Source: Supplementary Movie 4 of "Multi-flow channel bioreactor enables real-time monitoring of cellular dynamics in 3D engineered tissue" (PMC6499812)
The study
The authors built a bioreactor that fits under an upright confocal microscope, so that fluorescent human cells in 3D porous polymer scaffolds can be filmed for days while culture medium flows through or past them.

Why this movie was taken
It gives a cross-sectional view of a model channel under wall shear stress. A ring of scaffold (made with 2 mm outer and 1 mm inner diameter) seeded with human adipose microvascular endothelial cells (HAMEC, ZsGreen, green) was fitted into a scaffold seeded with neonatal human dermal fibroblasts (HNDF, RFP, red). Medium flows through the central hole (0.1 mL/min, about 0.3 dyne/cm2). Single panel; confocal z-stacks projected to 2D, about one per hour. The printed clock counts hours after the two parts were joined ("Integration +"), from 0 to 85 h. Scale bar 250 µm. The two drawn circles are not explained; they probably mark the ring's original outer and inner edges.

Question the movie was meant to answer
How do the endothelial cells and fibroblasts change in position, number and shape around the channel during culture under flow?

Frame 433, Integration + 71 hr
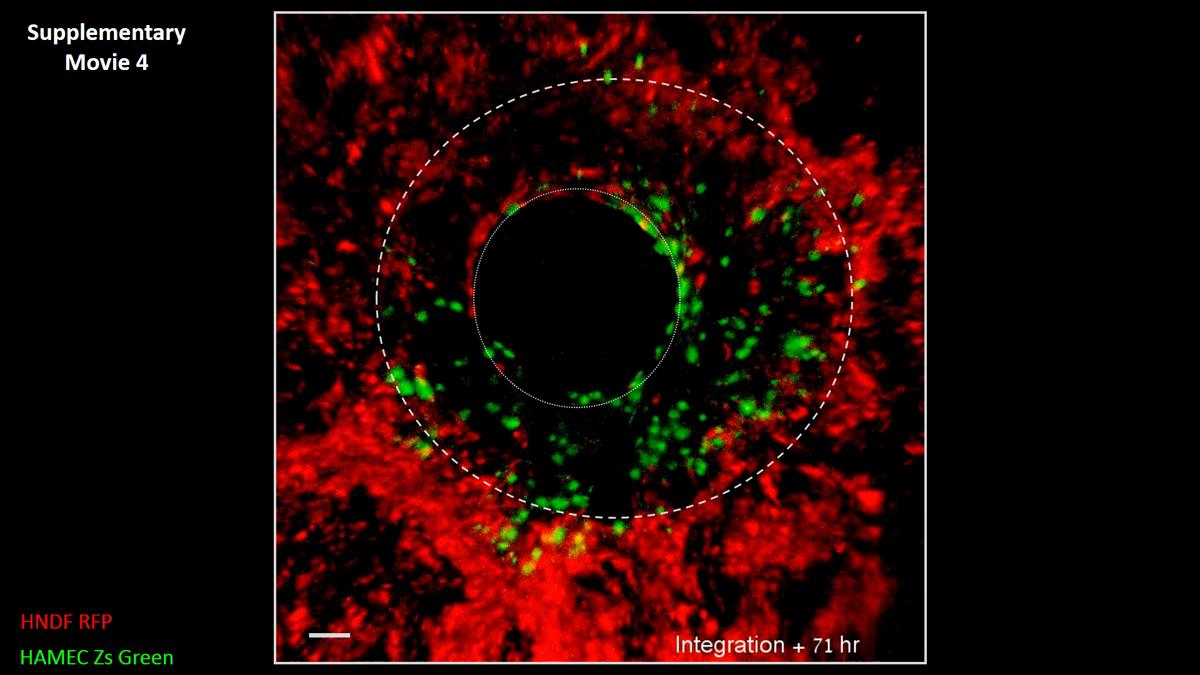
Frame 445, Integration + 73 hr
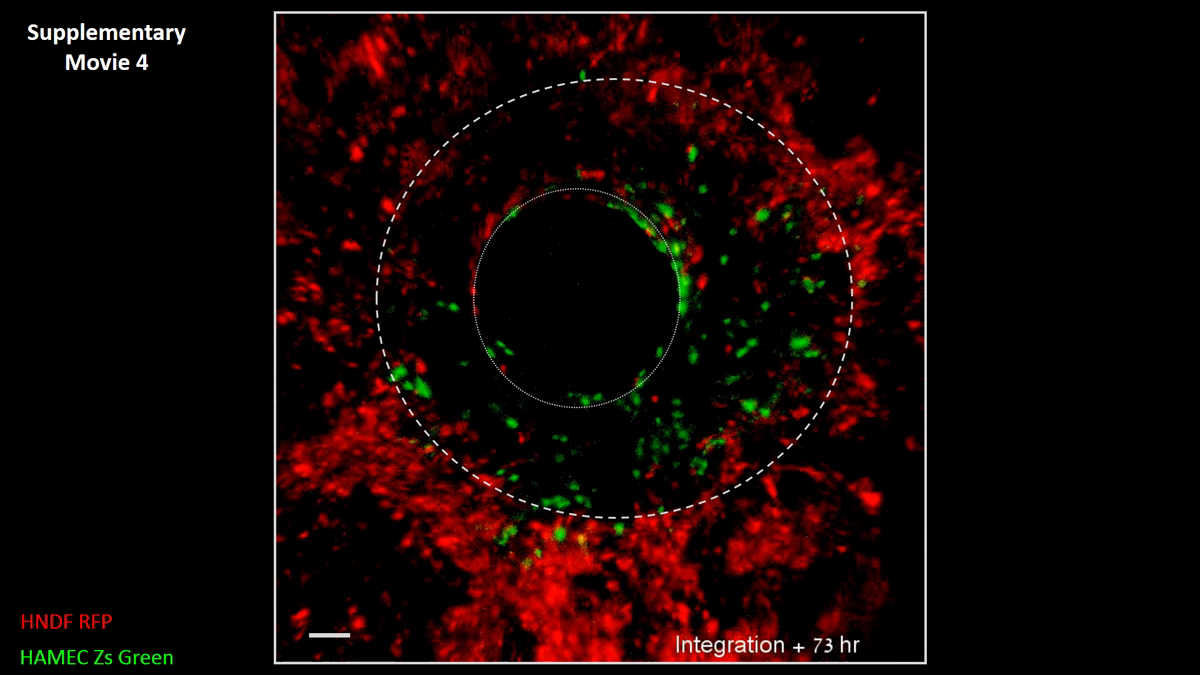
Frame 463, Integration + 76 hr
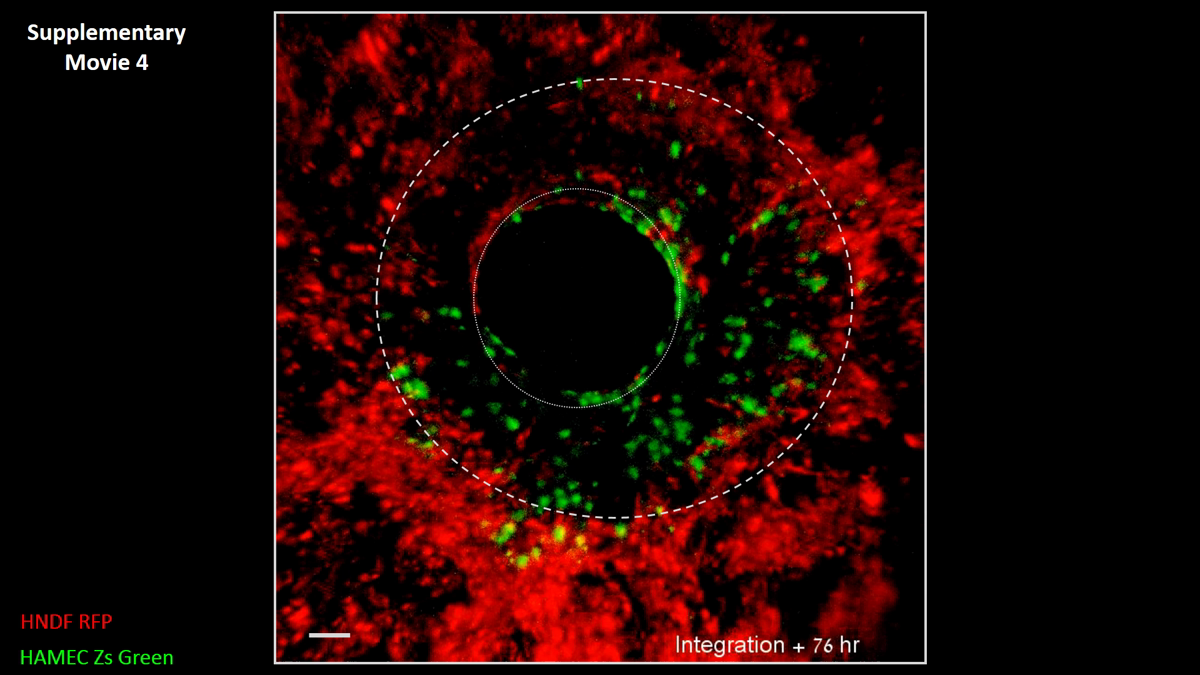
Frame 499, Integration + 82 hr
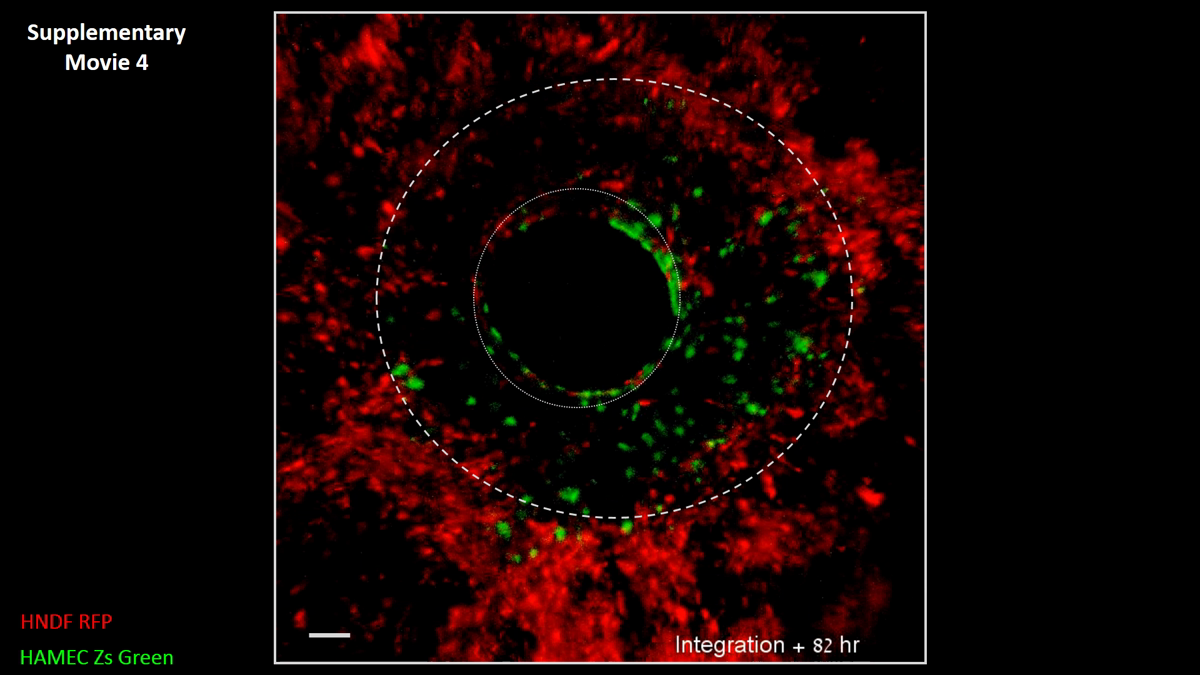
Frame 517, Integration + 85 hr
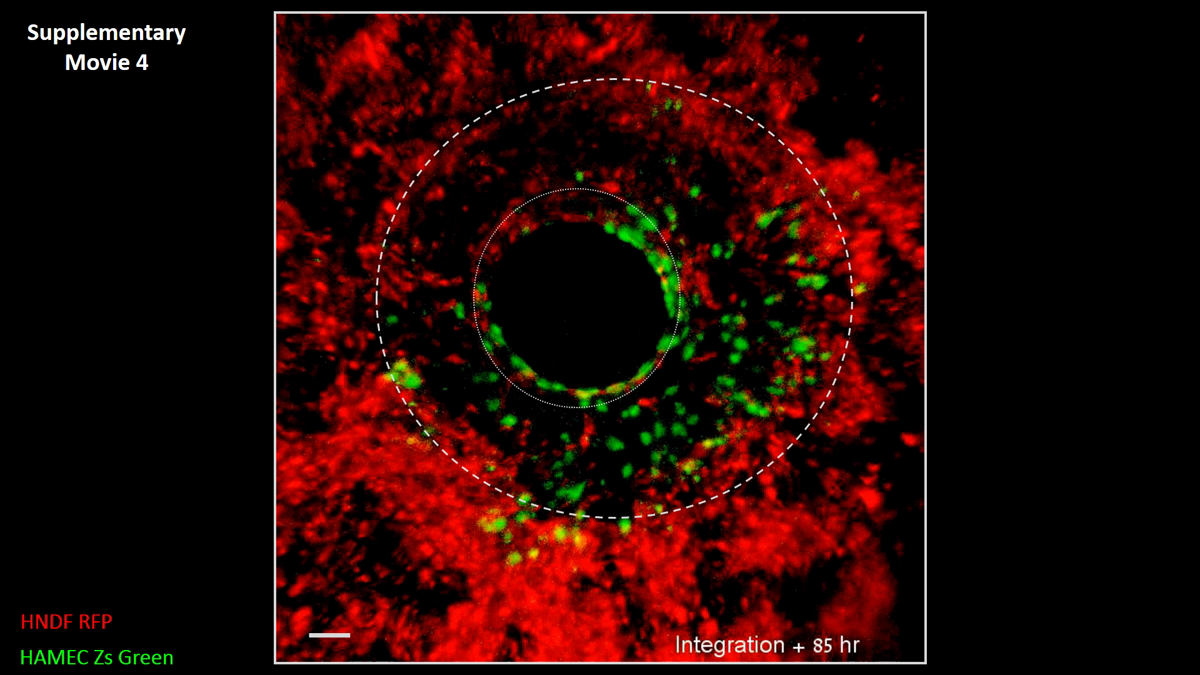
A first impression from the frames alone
The channel narrows off-centre as a smooth, cell-lined front. Seen: from about 70 h the inner face of the HNDF/HAMEC lining leaves the drawn lumen edge. It advances about 200 µm at the top (about 10 µm per hour by the scale bar), while the bottom row moves less. It stays a smooth curve, the lumen stays empty, and HNDF outside hold position. Established: fibroblasts in other porous scaffolds fill pores as tensioned chords, and wall shear in a round tube at constant flow rises with the inverse cube of radius. Inference: this could be tension-driven closure or bridging on new matrix, and the tissue would raise its own shear. The asymmetry is unexplained; the moving sector includes the HNDF-rich wall, but also the HAMEC-rich upper right, so cell type alone does not predict it.

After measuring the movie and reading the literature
Engineered flow channel narrows lopsidedly over several days
In both filmed flow channels the cell-lined wall moved inward faster on one side than the other, and in one of them the cells behind the fast side moved inward too; the cause was not tested.

The channel in Movie 4 narrows off-centre, as the first reader saw. The top wall comes in from about 750 to 460 µm from the drawn centre between 56 and 85 h, about 10 µm per hour, while the lower right wall barely moves. A fitted circle shrinks from 652 to 521 µm between 65 and 85 h and its centre moves down and right, though the fit is noisy in dim frames. Two details change: the top lining approaches from outside the drawn circle, crossing it at about 67-70 h, and the tissue outside does not all hold position.

The other flow construct, in Movie 5, does the same and more: radius 849 to 435 µm over 38 h, with the slow wall at the lower left and bottom. Off-centre narrowing is therefore seen in 2 of 2 flow constructs.

Whether the wall is merely overgrown was tested by tracking small image tiles behind it. In Movie 4, in 2 of 5 sectors, tissue moves inward well behind the edge and less with distance: at the top to upper right about 140 µm at the edge, 29 µm from 900 µm and none by 1.3 mm. Warped test frames with only the edge moving gave zero there. In the other three sectors the result is not distinct from overgrowth. The repeat in Movie 5 is equivocal: the whole field contracts by about 5%, and after removing this 42-50 µm remains at 1.2-1.4 mm in 3 of 8 sectors, but the outer field is uneven.

Two attractive explanations did not hold up. Fibroblast signal behind the wall predicts its advance only weakly, and several fast sectors in Movie 5 show almost none. The bypass control is not a clean negative: 3 of 8 sectors move in by 212-272 µm, unevenly, but much of this is shift of the whole tissue and the rest is dim. So neither a need for flow nor independence from it is shown.

Contraction and infilling by fibroblasts is the likeliest cause, but nothing here tests tension, matrix, scaffold movement or depth.

The paper already reports a smooth new inner border, draws a narrower hole and plots its filling. Fibroblast microtissues are known to close gaps by whole-tissue contraction with a stationary centre. What is left is the moving centre and, in one construct, the graded movement behind the wall: a modest new case of a known process.

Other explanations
1. Pure overgrowth on a still wall (layer-by-layer infill): contradicted in 2 of 5 Movie 4 sectors (18-54 µm beyond 900 µm against 0±2 in the edge-only test), but not in the other 3, where it may dominate. About 17% as sole cause.
2. Scaffold deforming, pulled by cells or by polymer change: fits the graded field and the whole-field contraction in both Movie 5 panels. Struts are not imaged. About 12% as the main cause, and may be part of the best reading.
3. Sampled plane changing in a tilted or tapered channel: jumps at about 24 and 52 h probably are refocusing. From 53 to 85 h movement is continuous and outer features stay fixed. Not excluded without z-stacks. About 8%.
4. Drift, zoom, display scaling: rejected for Movie 4. In Movie 5 a whole-field contraction or magnification term exists, but it is far smaller than the halving of lumen radius. About 3%.
5. Bodily shift of the ring: rejected as sole cause in Movie 4, because the bottom wall stays or moves in.
6. Flow required: neither shown nor excluded. The control's walls at 225°, 270° and 315° move in by 272, 212 and 260 µm, not smoothly (315° reaches 405 then returns to 464-510), and five sectors show little change or are too dim. Its tissue moves about 120-200 µm inward far behind the 315° and 270° wall too, so much of this is whole-tissue shift. One construct.

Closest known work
Nearest opened: PMC4799373 (passages). Fibroblasts close gaps in 3D collagen microtissues, beginning with contractility-mediated whole-tissue deformation; cells behind the edge move radially inward. Same: smooth hole closing with tissue behind it moving in. Differs: collagen, no flow or endothelium, centroid stationary. Left as new: a drifting lumen centre in 2 of 2 flow channels in a fused polymer scaffold, and graded movement behind the wall in 1.
PMC3764044 (passages): dermal fibroblasts fill scaffold pores as tensioned chords, with pores assumed stable. Same: filling of a round void. Differs: small pores, no flow, fixed wall.
PMC4309897 (abstract only): epithelial gap closure by edge tension; different tissue.
PMC6499812 (source, opened): reports the new inner border and plots the filling of the hole.

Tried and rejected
Wrong lumen centre in the first segmentation, refitted. Largest-empty-disk area works for Movie 5 flow from frame 206 but not for most control frames. A 1/r strain field does not fit Movie 4; the decay is steeper. 'Fast side is the fibroblast-backed side' was dropped as a claim: weak correlations and fast sectors without detected HNDF in Movie 5. 'Flow is not required' was dropped as a claim: much of the control movement is whole-tissue shift. The large (726 µm) tiles of checks were too coarse for Movie 5 and were replaced by 36 px tiles. Searches 26-28, 32-34, 36-38 gave no closer paper in the open set.

